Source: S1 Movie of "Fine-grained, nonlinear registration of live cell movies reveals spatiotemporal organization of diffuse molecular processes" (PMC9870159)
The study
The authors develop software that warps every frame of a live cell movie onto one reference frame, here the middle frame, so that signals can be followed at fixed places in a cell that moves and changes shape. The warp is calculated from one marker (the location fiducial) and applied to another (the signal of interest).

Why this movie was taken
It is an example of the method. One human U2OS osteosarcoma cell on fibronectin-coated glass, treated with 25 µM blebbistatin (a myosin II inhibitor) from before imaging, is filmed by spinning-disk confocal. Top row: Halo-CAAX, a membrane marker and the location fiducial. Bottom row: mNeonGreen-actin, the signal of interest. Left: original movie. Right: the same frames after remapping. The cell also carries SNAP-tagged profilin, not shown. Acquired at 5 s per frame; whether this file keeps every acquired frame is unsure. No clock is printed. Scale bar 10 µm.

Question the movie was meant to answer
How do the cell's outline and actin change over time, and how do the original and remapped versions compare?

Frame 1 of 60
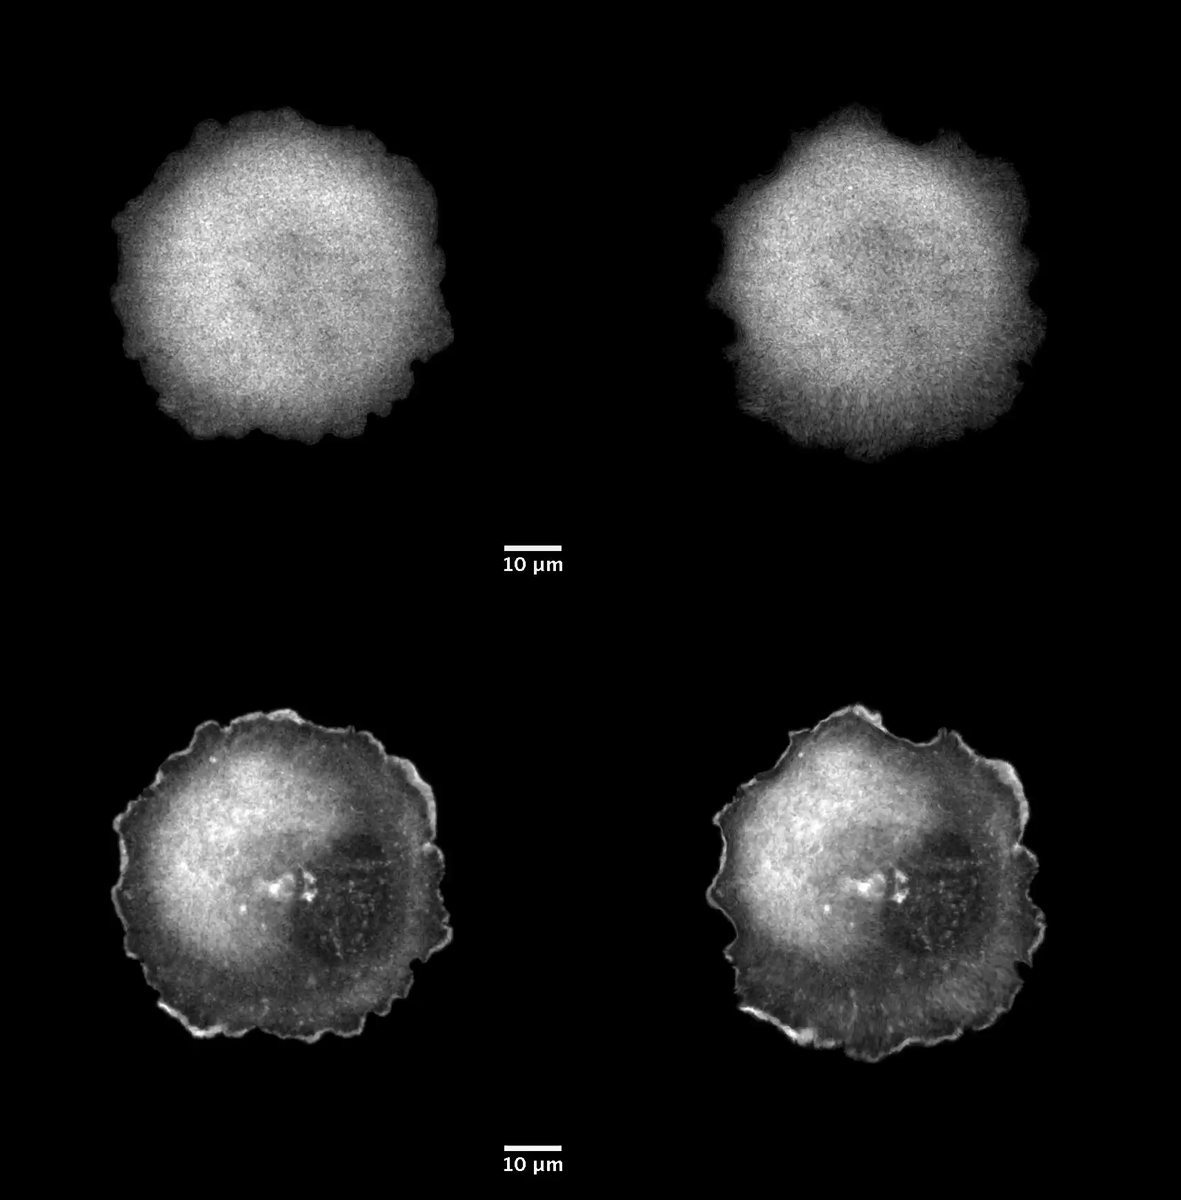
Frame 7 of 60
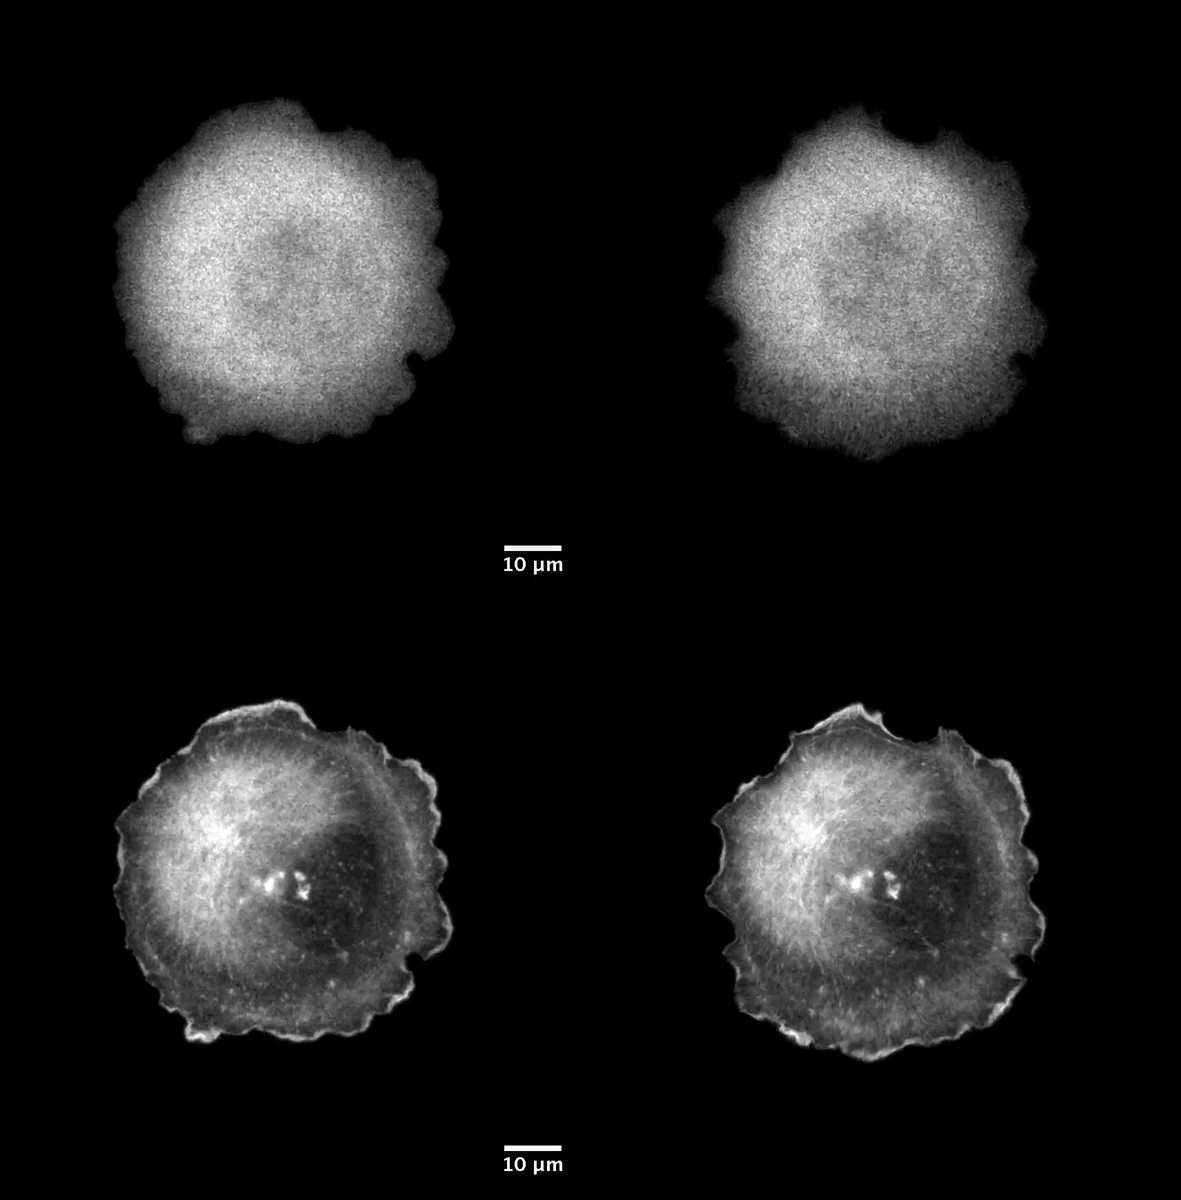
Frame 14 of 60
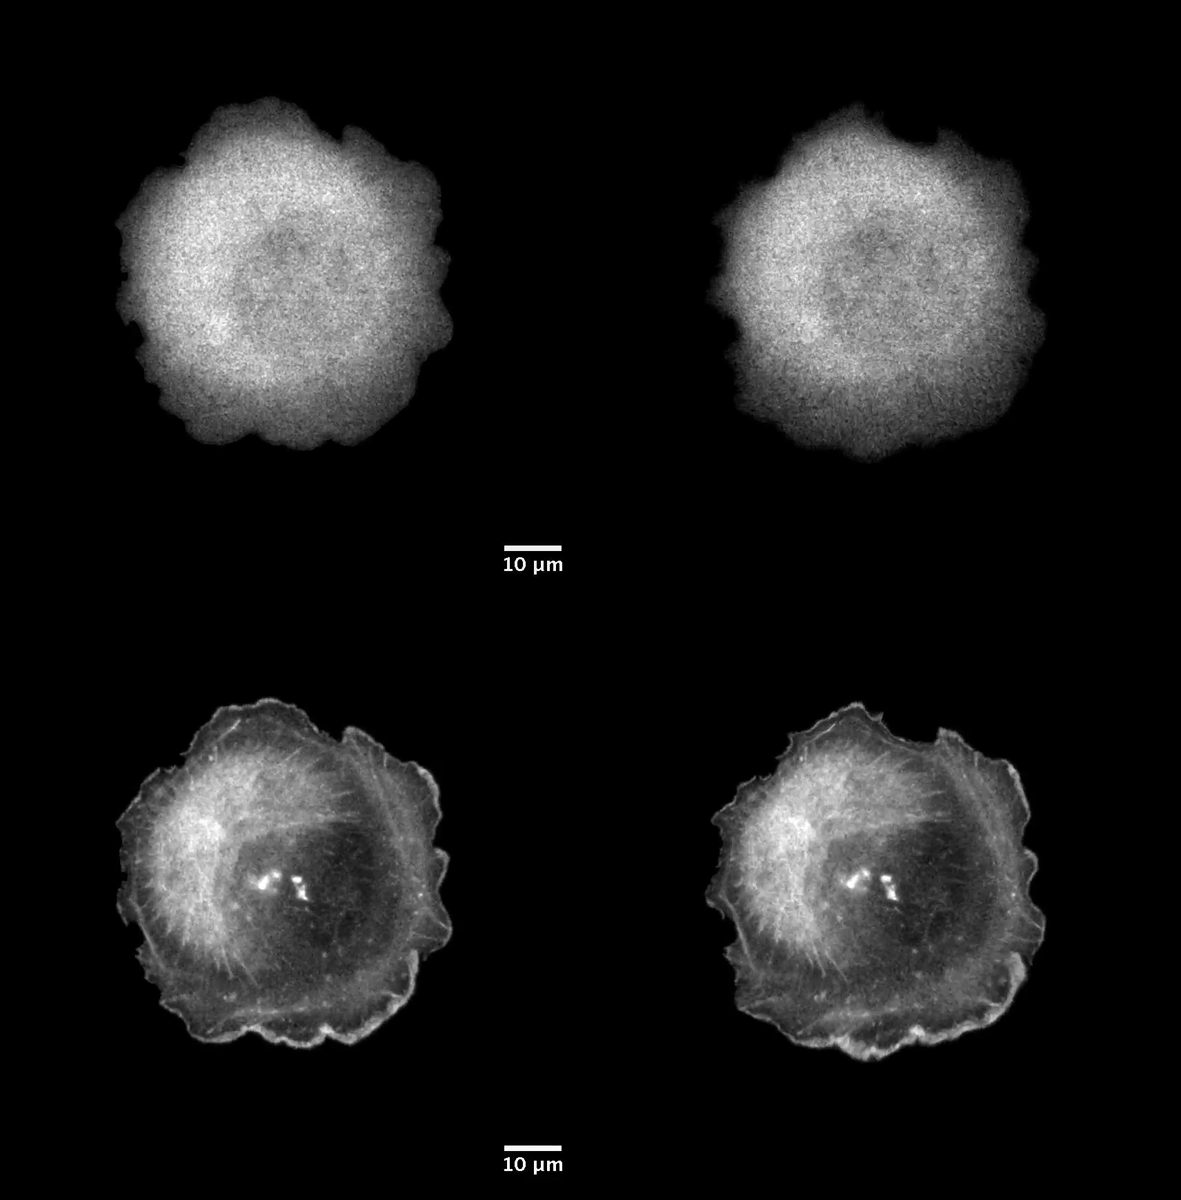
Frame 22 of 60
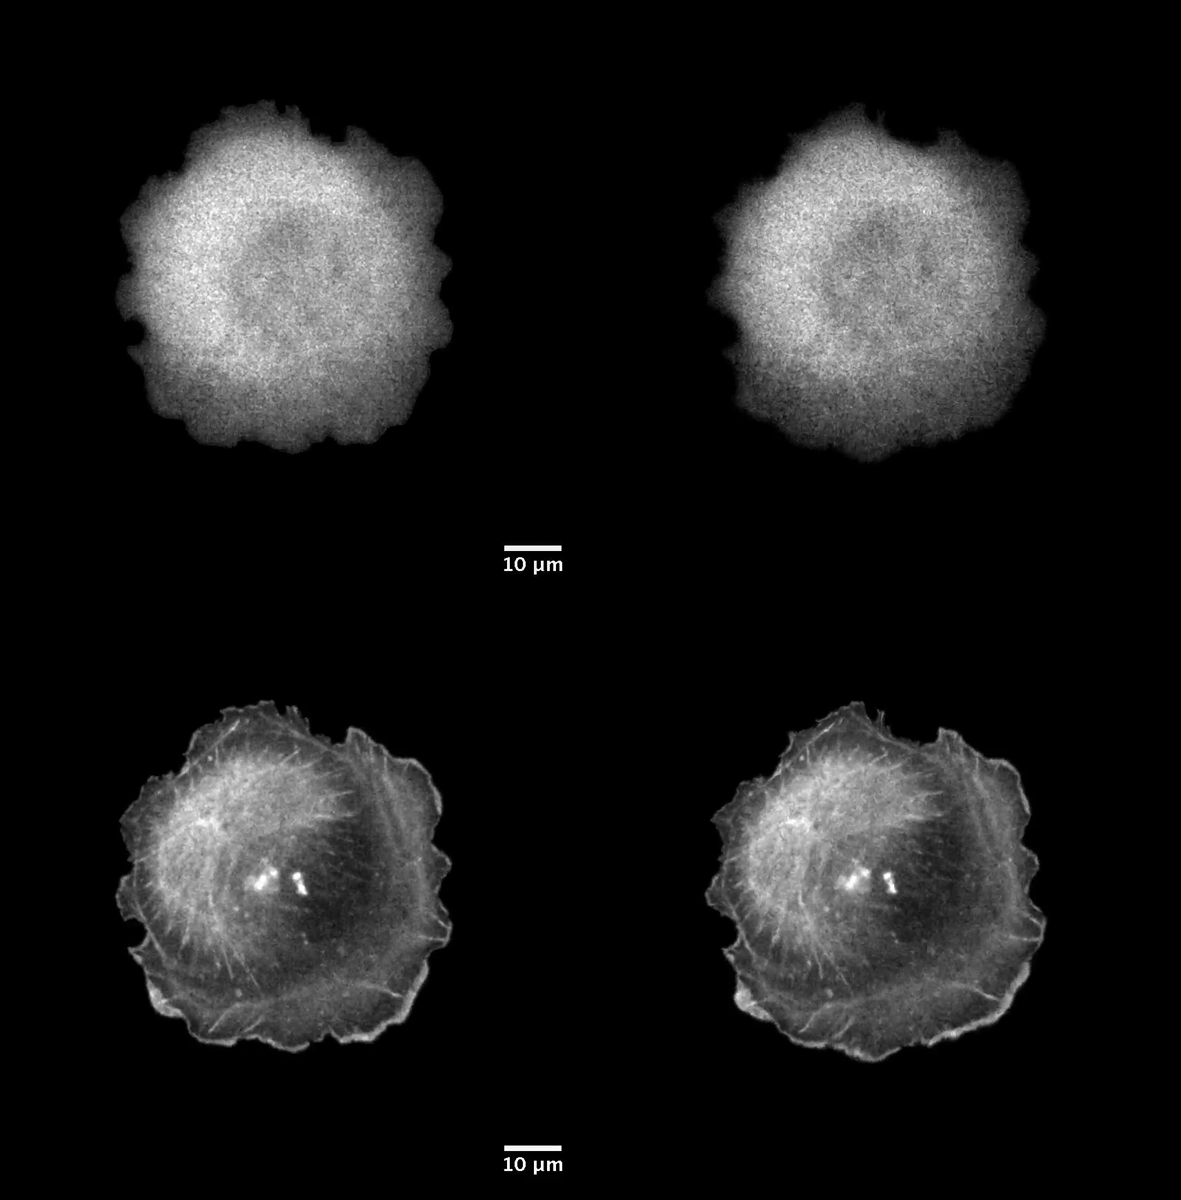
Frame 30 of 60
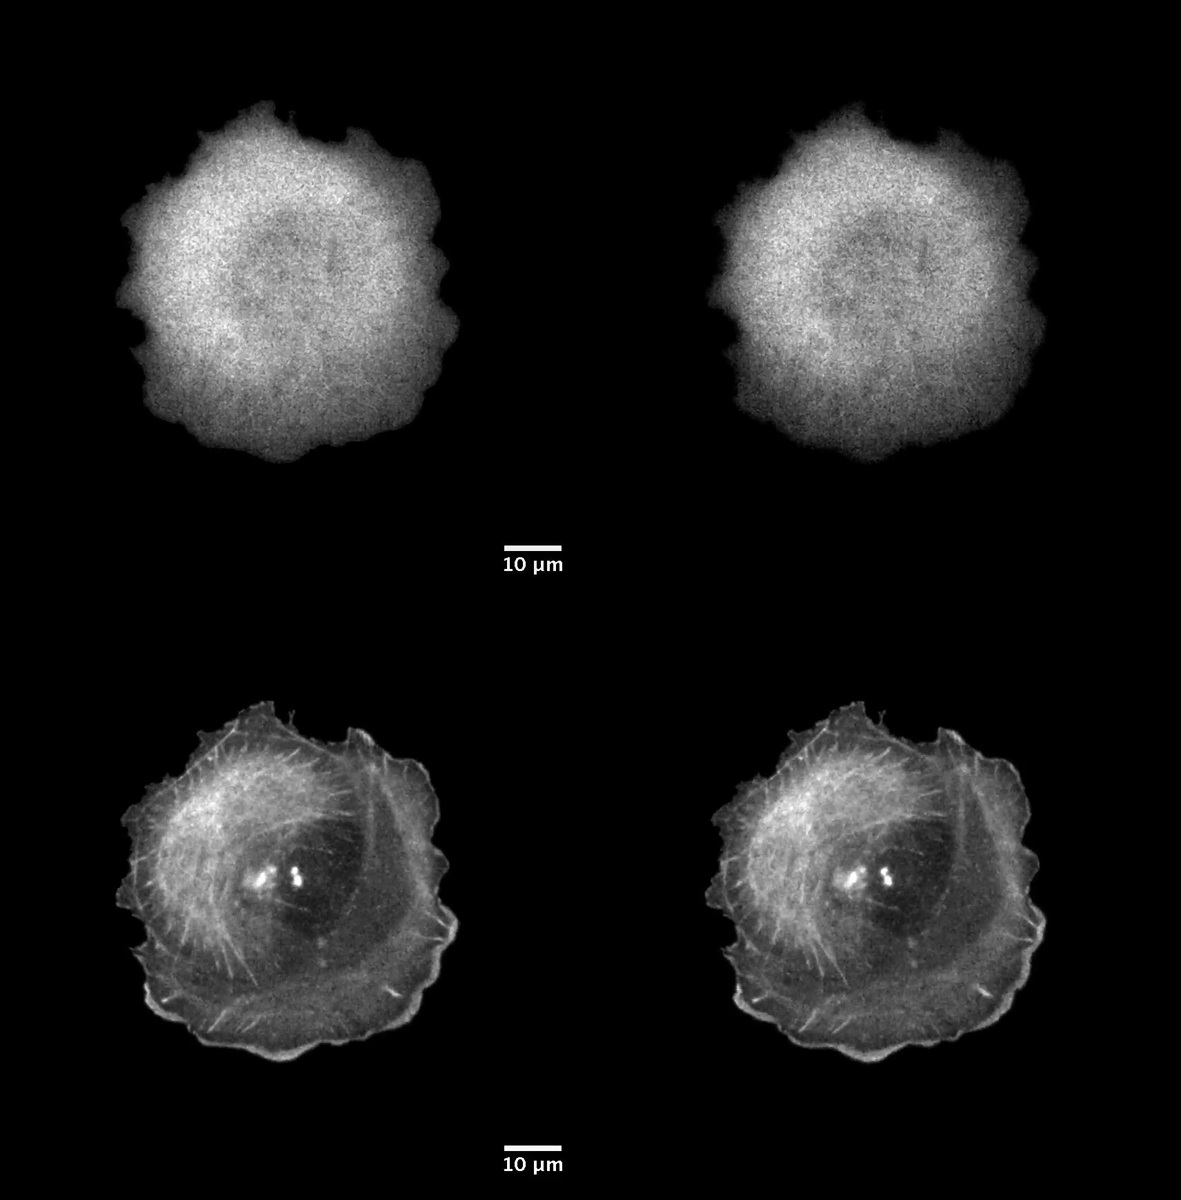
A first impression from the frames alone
The actin crescent already present at the start marks the future retracting side. Seen: in frame 1 the outline is nearly round, but the interior is asymmetric, with a bright crescent on one side of the nucleus. Radial bundles emerge in that crescent, its margin later withdraws, and the lasting protrusion forms roughly opposite. Inference: the outline's symmetry breaking may follow an internal asymmetry that precedes it by many minutes. Against this, the first strong protrusion, at the top, is next to the crescent, and this is one cell.

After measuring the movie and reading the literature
Early actin crescent faces away from later protrusion
In one drug-treated cancer cell (1 of 1 that clearly polarized on film), the side holding more actin when filming began later pulled in while the cell spread roughly opposite, but polarization may already have been under way, so whether the actin predicts direction is untested.

The needed test, many cells filmed from before drug with crescent and protrusion angles compared, cannot be run from these movies. What follows is one cell; the only other actin cell does not show the pattern.

A cell that starts to move must choose a front and a back. The first reader noticed that this blebbistatin-treated U2OS cell was nearly round at frame 1 yet already carried a bright actin crescent, and that this side later withdrew.

In 1 of 1 clearly polarizing cell, the pixels bear this out. In the unwarped panels, crescent actin averages 205 grey levels against 49 opposite, pointing to the upper left (146 degrees), while the outline is close to circular. The edge later retracts by up to 5.9 um over the crescent side and advances by up to 6.8 um below and to the lower right; the centroid moves 4.2-4.4 um toward 306 degrees at every threshold and in both channels. Crescent and net protrusion are 160-165 degrees apart. Membrane signal has 11% asymmetry against 73% for actin, so thickness alone is unlikely.

Several measurements go against a predictive reading. The first small shift, frames 5-9, was toward the upper right; the final axis appears around frames 17-25, about 5-8 minutes in (inference from a 5-1255 s span). Rotating the early actin profile gives a better fit in 1-3 of 23 rotations inside the cell and 6 of 23 at the margin, where early actin points elsewhere (67 degrees); the membrane signal correlates almost as well. The second actin cell, in S3 and S6, starts with a near-symmetric ring; its slight drift is toward, not away from, its slightly brighter side, and it hardly polarizes.

Whether the crescent came before symmetry breaking is also unsettled. The Fig 7 caption places the break at 150-250 s into the movie, after 500 s in drug, but the reply to reviewers says filming began 20 minutes into the rearrangement. I favour a rear already forming at frame 1. Cause is untested: there is no myosin, filament-specific or centrosome marker.

The paper shows the crescent in Figs 1b and 7b, labels that side the back and plots actin there. It states that profilin coherence already marks the future leading edge and is low at the future rear. It does not discuss the crescent as a predictor in the passages I read. The nearest paper opened, PMC5863766, shows myosin II marking a future Dictyostelium rear seconds before retraction. The cited protocol paper could not be read, and the S1 Fig picture was not seen.

Verdict: a real observation in one cell; prediction unproven.

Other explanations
1. Chance alignment (about 20%): a random axis falls within 15-20 deg of opposite with 8-11% probability; rotation ranks are 2-4 of 24 inside and 7 at the margin; the cell was chosen as an example. Not excluded.
2. Off-centre nucleus and thicker cytoplasm (about 10% as sole cause). For: CAAX also points that way and correlates with edge displacement up to -0.72. Against: CAAX asymmetry 11% against 73% for actin, ratio keeps 65%. CAAX marks membrane, not volume, and mNG-actin includes monomer, so thickness is not fully excluded.
3. True internal asymmetry that precedes and sets the axis (about 5%): fits the caption's 150-250 s break, but needs cells filmed before drug.
4. Focus or bleaching artefact (below 3%): edge sharpness falls 31 to 23, which could be focus loss or loss of the bright rim, but crescent texture rises; total actin falls 14%, CAAX 2% by frame 57; the crescent angle does not change.
5. Registration artefact: excluded for the main result, as the original panels were used.

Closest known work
Nearest opened: PMC5863766, Dictyostelium: myosin II gathers at the prospective rear 2-4 s before retraction in a repellent and is needed for it, while F-actin bias there comes later. Same: a cytoskeletal asymmetry marks a future rear before the edge moves. Differs: myosin, seconds, external cue, no blebbistatin. Left as new: one blebbistatin-treated U2OS cell in which interior actin, minutes earlier, lies on the later rear side.
PMC9870159 (source, opened): same cell; front and back labelled; early profilin coherence at the future front; crescent not discussed.
PMC7463699 (not opened; abstract opening): spreading fibroblasts with cell mass and nucleus moving to the rear; nearest to the thickness rival.
PMC4802415, PMC5206284 (not opened): bistable polarity and actin-myosin models.
Lomakin et al. 2015, the cited protocol, was not found or readable in the open collection, so prior reporting there is not excluded. Keratocyte rear-first symmetry breaking is recalled, not read.

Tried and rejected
Thickness or focus reading: the actin/CAAX ratio keeps most of the asymmetry and direction is constant, so rejected as sole cause. Rotation null: came out inconclusive, ranks 2-7 of 24. Second cell via S3 outlines and S6 actin: weak and, if anything, opposite in sign; warped and hardly polarized. Matching S7 to the main movie by outline: second half 0.97-1.00, first half 0.72-0.87, so not used for timing. S4 lacks actin and unwarped outlines. Lomakin paper not accessible.

